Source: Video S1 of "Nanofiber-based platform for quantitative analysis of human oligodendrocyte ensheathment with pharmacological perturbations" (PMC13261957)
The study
The authors make oligodendrocytes from human induced pluripotent stem cells by switching on SOX10, OLIG2 and NKX6-2 with doxycycline. They culture them on parallel polycaprolactone fibers, 0.7 µm in diameter and coated with Matrigel and laminin, as a stand-in for axons, and use this to test compounds.

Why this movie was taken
It adds live imaging to the fixed-cell images of these cultures. The cells come from an iPSC line with tdTomato at the C-terminus of MBP, a mature oligodendrocyte marker; the signal is shown here in green. No neurons and no test compound are mentioned for this movie. Single panel, one fluorescence channel; the fibers are not labelled in the frames. Images were taken every 30 min for 48 h at 37°C. The file has 92 frames, slightly fewer than 48 h would give, and no clock or scale bar is visible in the first and last frames. The exact culture day at the start is not stated (about two weeks of doxycycline for this set of experiments).

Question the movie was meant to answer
How do the cells and their processes behave on the nanofibers over time?

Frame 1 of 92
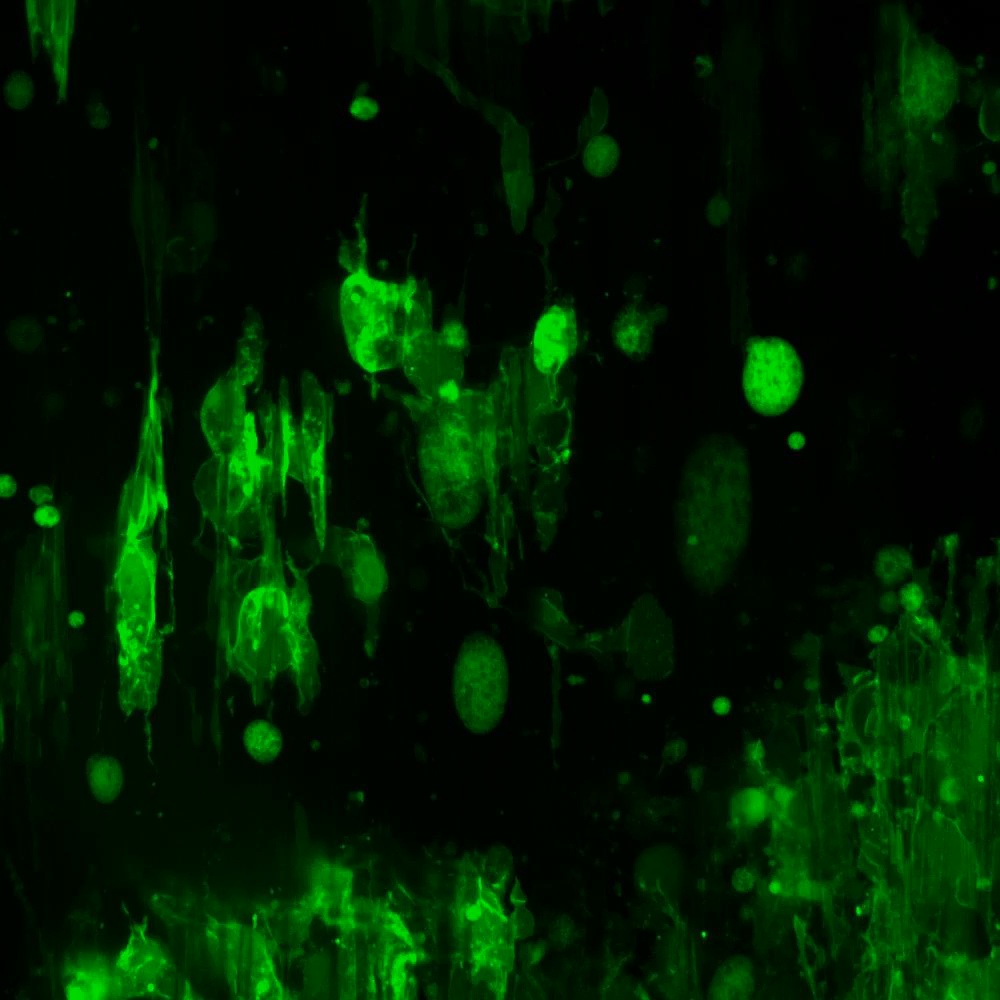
These are human iPSC-derived oligodendrocytes driven to mature by SOX10, OLIG2 and NKX6-2, living on inert fibers that stand in for axons. In vivo, an oligodendrocyte sends out processes, selects axons, and spreads membrane that wraps them. MBP binds the inner face of that membrane and helps zip its layers into compact myelin. Other work shows that cultured oligodendrocytes can form immature myelin on fixed axons and synthetic fibers, without active axonal instruction (PMC7523326), so this culture tests what the cells do with geometry and an adhesive coating alone.

The visible cells have already switched on MBP, to very different levels, and many are polarized by their substrate. Their bodies and sheets stretch along one shared axis, and parallel MBP-tdTomato streaks run through them, probably membrane following the unlabelled fibers. This shows alignment; it cannot show whether membrane encircles a fiber. Several cells also carry thin, branched or curved processes that leave this axis, and denser networks occupy the lower edge and one corner.

Among them lie mottled, smooth-edged ovals without processes, several of them long in the fiber direction; one sits within the central cluster. They could be rounded cells or swellings in the fiber mat. The small bright spheres are probably rounded or dying cells and fragments. The next 48 h should show whether processes extend, hold or retract, and which cells survive; cells without MBP remain invisible.

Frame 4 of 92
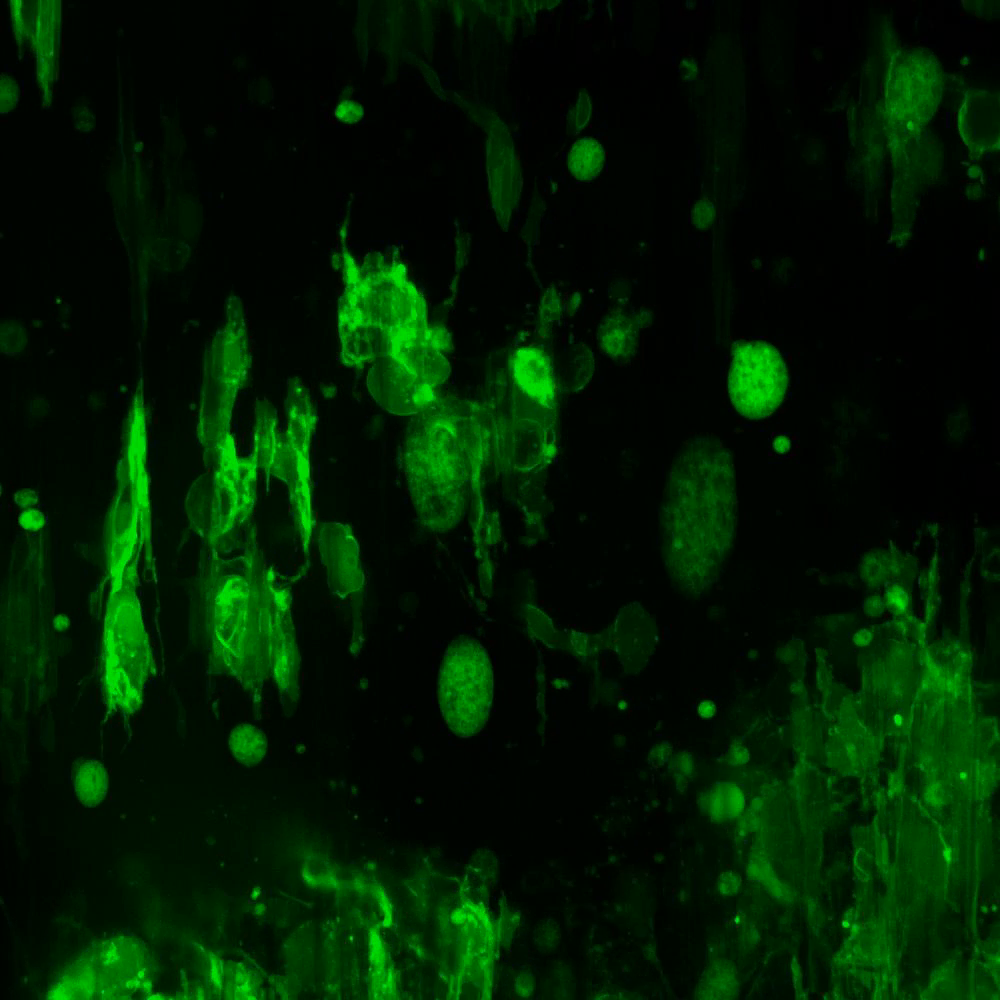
Over about 1.5 h the oligodendrocytes remodel their membrane strongly, but with little net growth. Remodelling this fast probably reflects cytoskeletal pulling and redistribution of existing membrane more than new MBP synthesis. One sheet in the left-hand group narrows and lengthens along the fiber axis, while the neighbouring spindle-shaped cell draws the bright part of its long process back toward its body. A compact bright cell near the centre shifts along the same axis, so the fibers seem to guide movement in both directions. Between two cells of the left group, a curved process now joins the tail of one to the other, as an earlier link to a small neighbour disappears.

The brightest central cell becomes ragged, and thin-walled, rounded membranes swell beside it and the shifting cell. These could be loose lamellae or stress blebs; MBP cannot distinguish them. The mottled ovals keep their shape and relative positions, so loosely attached cells are an unlikely explanation for them.

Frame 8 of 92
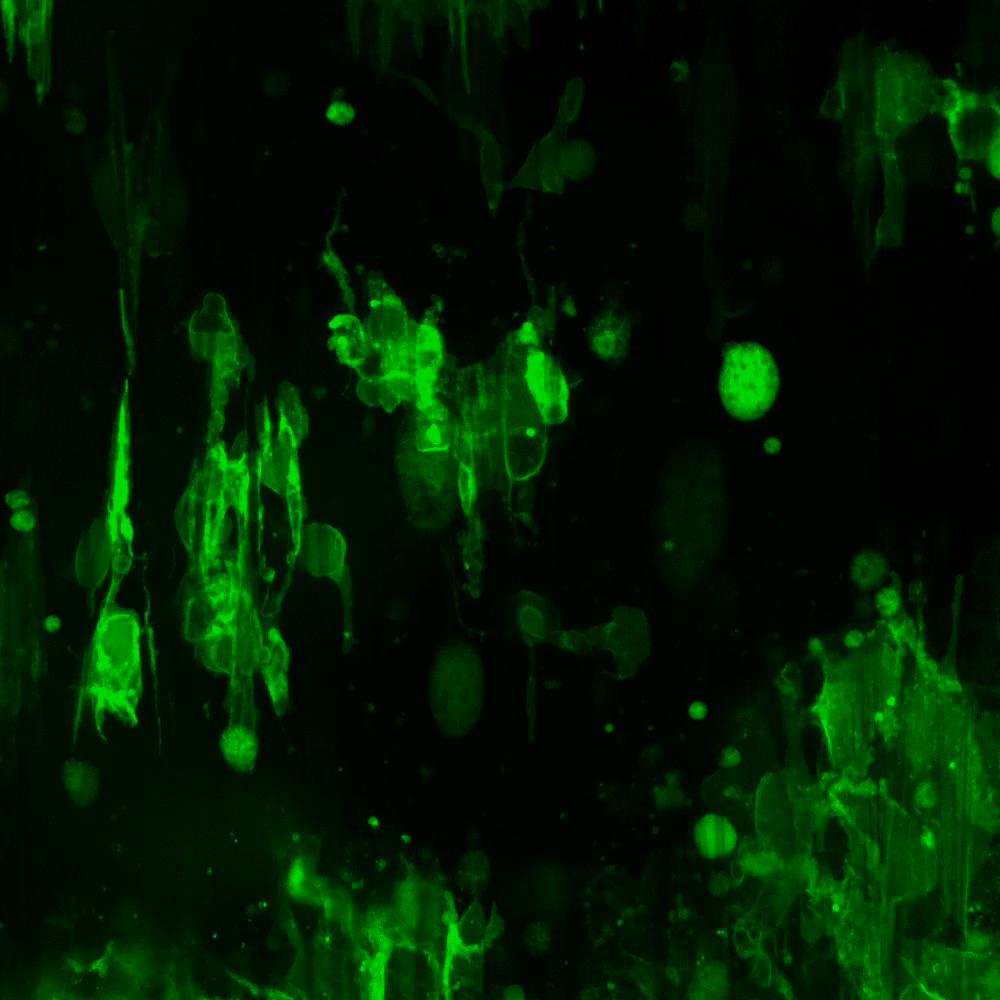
Over these 2 h the oligodendrocytes keep rebuilding their membrane, and the fibers still guide much of the work. In the left-hand group, the upper sheet gathers into a narrow stalk with a rounded head, while the cells below fill the gap between them with streaked membrane. The neighbouring spindle cell thins at its middle until a slender neck joins process to body, yet an MBP-bright thread appears further out along its process, so the earlier withdrawal was not a lasting retraction. Probably, contractility pulls membrane inward while adhesions hold parts of it along the fibers.

Near the top, a small cell spreads a triangular lamella toward a neighbouring process. By contrast, the brightest central cell breaks up into rounded lobes, which are replaced between frames; this suggests stress blebbing, but its death is not established.

Several smooth ovals dim together while keeping their outlines. A focus shift could explain this, so it need not mean MBP loss.

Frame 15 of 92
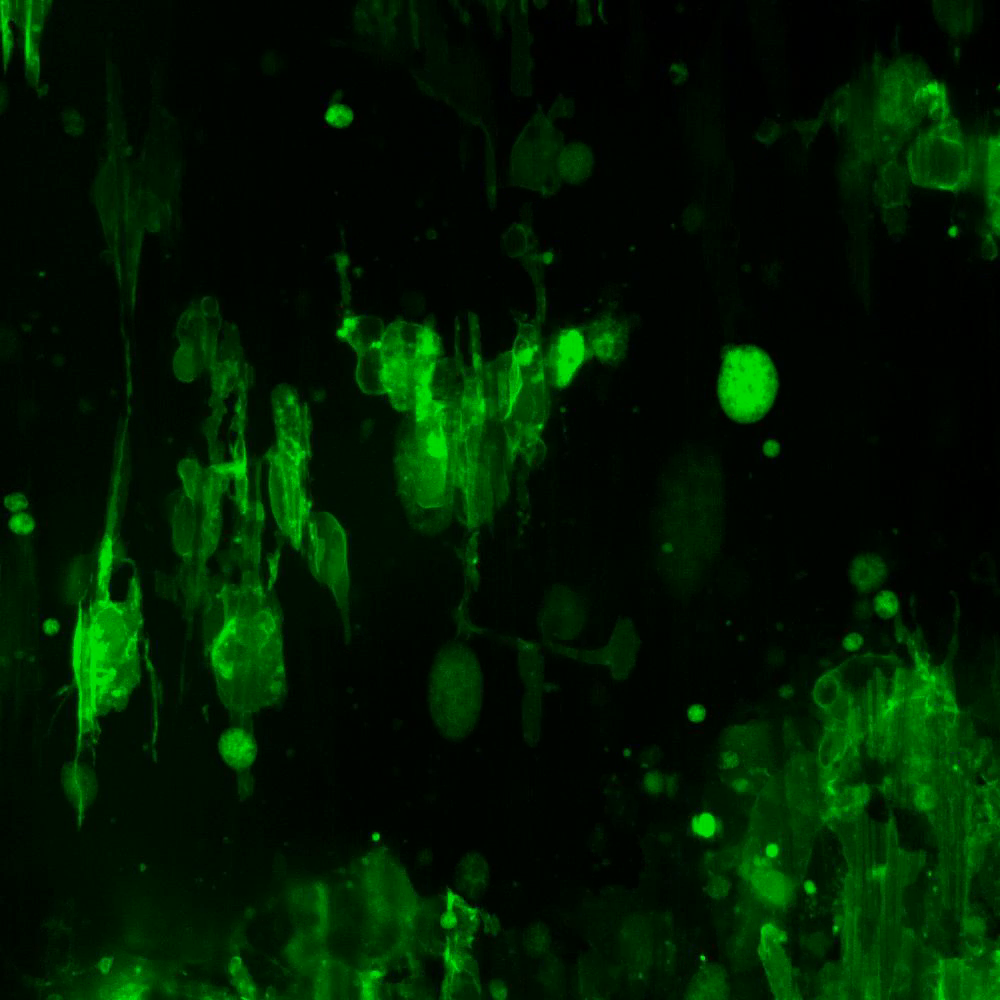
The oligodendrocytes are reallocating membrane between process and body, with advance in one place matched by withdrawal in another. Over 3.5 h the left spindle cell gradually draws the bright bulk of its long process down to its body, leaving a thin thread behind, while the opposite end sends MBP-bright streaks along the fiber axis. In its neighbouring group, the lower cell gathers into a compact body as the membrane above thins into strands, yet a bridge across the axis persists, so fibers bias these contacts without dictating them.

The brightest central cell remains lobed but has not collapsed. One lobe advances along the axis during the first hour, then holds, suggesting rapid protrusion followed by adhesion. Lower down, a branched process linking cells becomes clearer.

The lamella near the top pulls in its sharp tip but does not withdraw: it spreads along the axis and raises a new point toward the top edge, while a fine thread still reaches the neighbouring process. The cell is probably trading a crosswise contact for axial ones. Beside the dense corner network, where gaps open, a round cell condenses into a small bright sphere, probably dying.

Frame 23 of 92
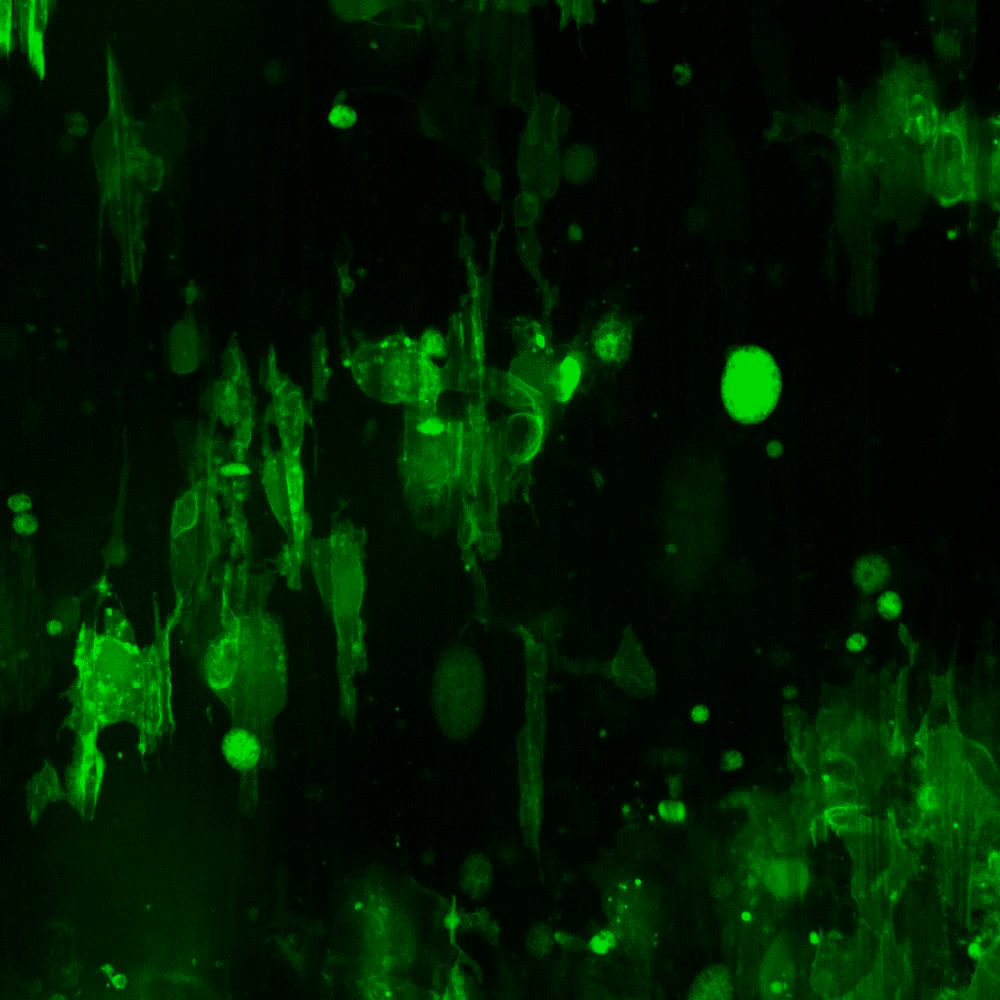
The oligodendrocytes now favour extension along the fibers while giving up weaker or off-axis links. Near the top, the small cell loses its crosswise thread within the first hour. Over the next hour or so it meets a strip advancing from the top edge and drops a process onto the arm rising from the ragged central cell, making one chain along the axis. Below the centre, a short side branch lengthens to about twice its size, mostly within the first 2 h, while its crosswise link to a small neighbour thins. Such a burst suggests actin- and microtubule-driven growth along a fiber, then stabilization by adhesion. The ragged central cell likewise sends a thin streak along the axis early, which persists while many lobes shrink or rearrange. Its blebbing therefore looks more like survivable stress than a route to death.

The left spindle cell loses its long process within about 2 h, leaving only a faint remnant. Its body broadens into parallel streaks, and a thin strand reaches toward the neighbouring group. It has probably traded one long arm for several shorter fiber contacts. To the right of that group, a teardrop-shaped cell elongates along the axis.

The lower-edge network dims, but defocus could contribute.

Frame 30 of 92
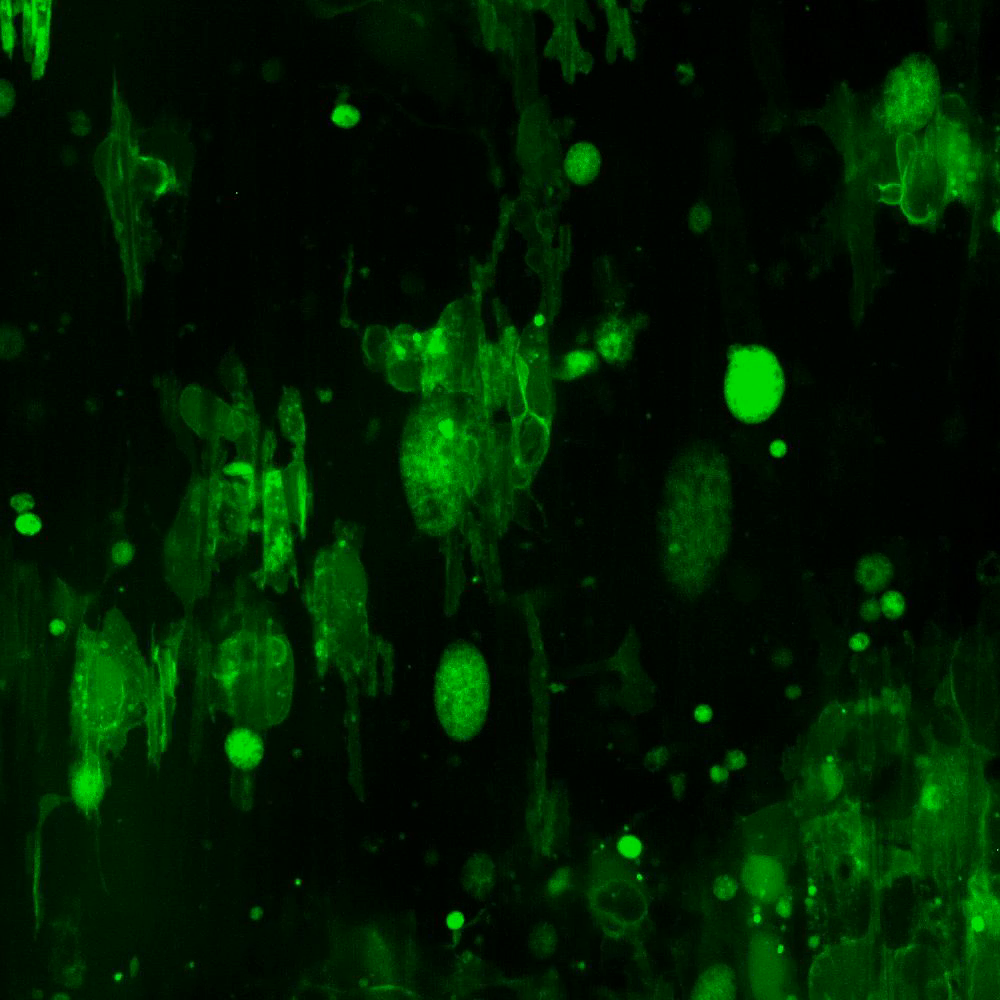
The oligodendrocytes keep converting broad sheets into narrow extensions along the fibers. The teardrop-shaped cell broadens over the first 2 h, then its lower end splits into a fringe of parallel fingers beside a lengthening tail, probably where adhesions along separate fibers divide one advancing edge. The left spindle cell gathers its body while a small lamella at its base narrows into a long process, reached by a bent, off-axis neck.

The branch below the centre does not stay stable, as I had suggested: its shaft thins while membrane collects at its far end, implying distal redistribution. The ragged central cell fills its internal gap and puts out new downward streaks. Its old thread toward that branch is lost, but one of the new streaks soon bridges to the branch instead.

In the left-hand group, the rounded head that had pulled away from the upper sheet slides steadily back down the axis and rejoins the strands below, so it is cell membrane returning to its own group. Toward the end, a faint sheet starts to climb beside it. The mottled ovals do not move; they brighten and dim together, which points to focus. The central cell's brighter lobe has the same mottled texture and rhythm, so it is probably such an oval lying under the cell.

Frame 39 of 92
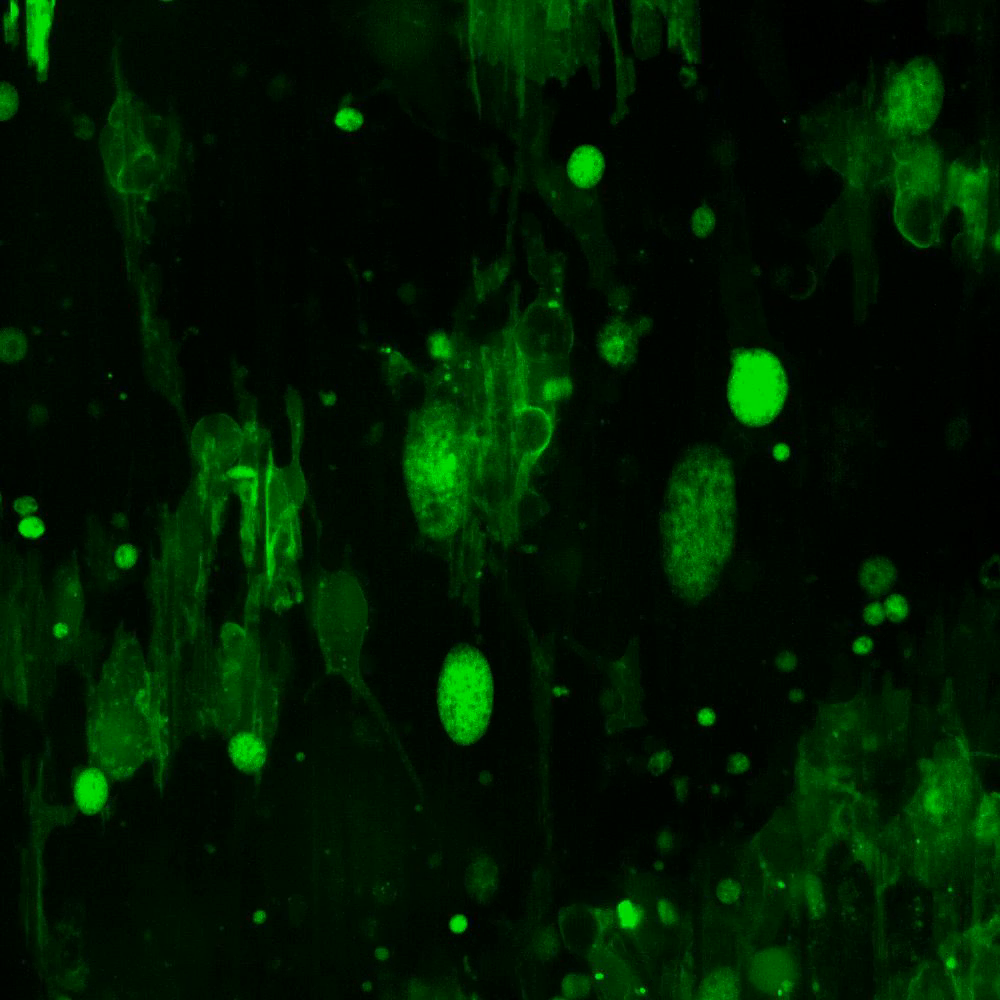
The oligodendrocytes make long fiber-guided advances while abandoning many shorter ones, so alignment with a fiber does not guarantee a stable contact. The spindle-shaped cell at upper left and the left-hand group grow toward each other: the cell's tail lengthens down the axis while a faint, streaked sheet climbs from the group. They meet after about 2 h, and the joined arm persists. The upper cell's body later rounds up around bubble-like membrane, probably because material and tension shift into the arm. From the top edge, a streaked sheet with a fringed front advances for about 3.5 h, then holds. In front of it, the chain linking the small upper cell to the central cell breaks between 1 and 3 h, and the upper cell swings its process off the axis.

The teardrop-shaped cell changes course: its fringe of fingers and straight tail disappear, its outline smooths, and a thin oblique process emerges. The fingers were therefore exploratory; probably their adhesions released and cortical tension rounded the body. Below the centre, the branch thins further and loses its distal membrane, so that accumulation was temporary too.

The ragged central cell loses its upper side lobes and keeps more parallel streaks, though rounded blebs persist. This again favours survival over collapse.

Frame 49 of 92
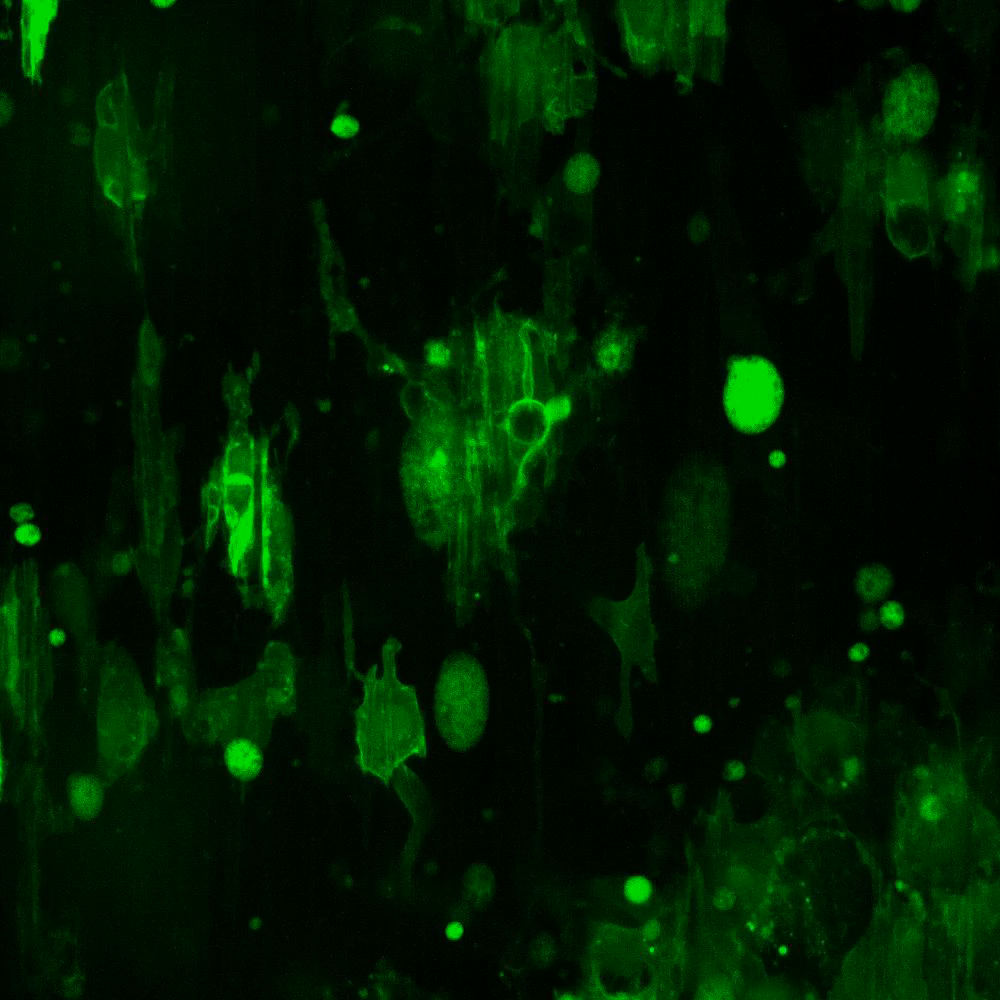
Some oligodendrocytes now move their whole bodies as well as their processes. Over the first 2.5 h the teardrop-shaped cell thickens its oblique process. Its body then follows, spreading a toothed edge and gathering into a compact, spiky form about a cell length away, with a thin thread left behind. The earlier rounding and oblique process therefore look like preparation for relocation; probably the process anchored ahead while contractility pulled the body after it.

The left-hand group separates as its brightest cell gathers MBP-rich membrane into parallel strips and its rounded head flattens. The arm from the upper-left cell switches partners: by about 2 h its thread to that head gives way to a junction with the streaked sheet alongside, and the joined membrane gathers into a spindle. Because much of this arm began as the sheet that climbed from the group, the spindle is probably a neighbour's membrane, held to the upper-left cell by only a thread.

A long process appears off the ragged central cell's upper flank from about 1.5 h and thickens, while the small cell below and to the right becomes three-armed. In the corner network, a speckled gap already open at the start becomes rounded, with bright specks along its rim, perhaps from sheet retraction or local breakdown.

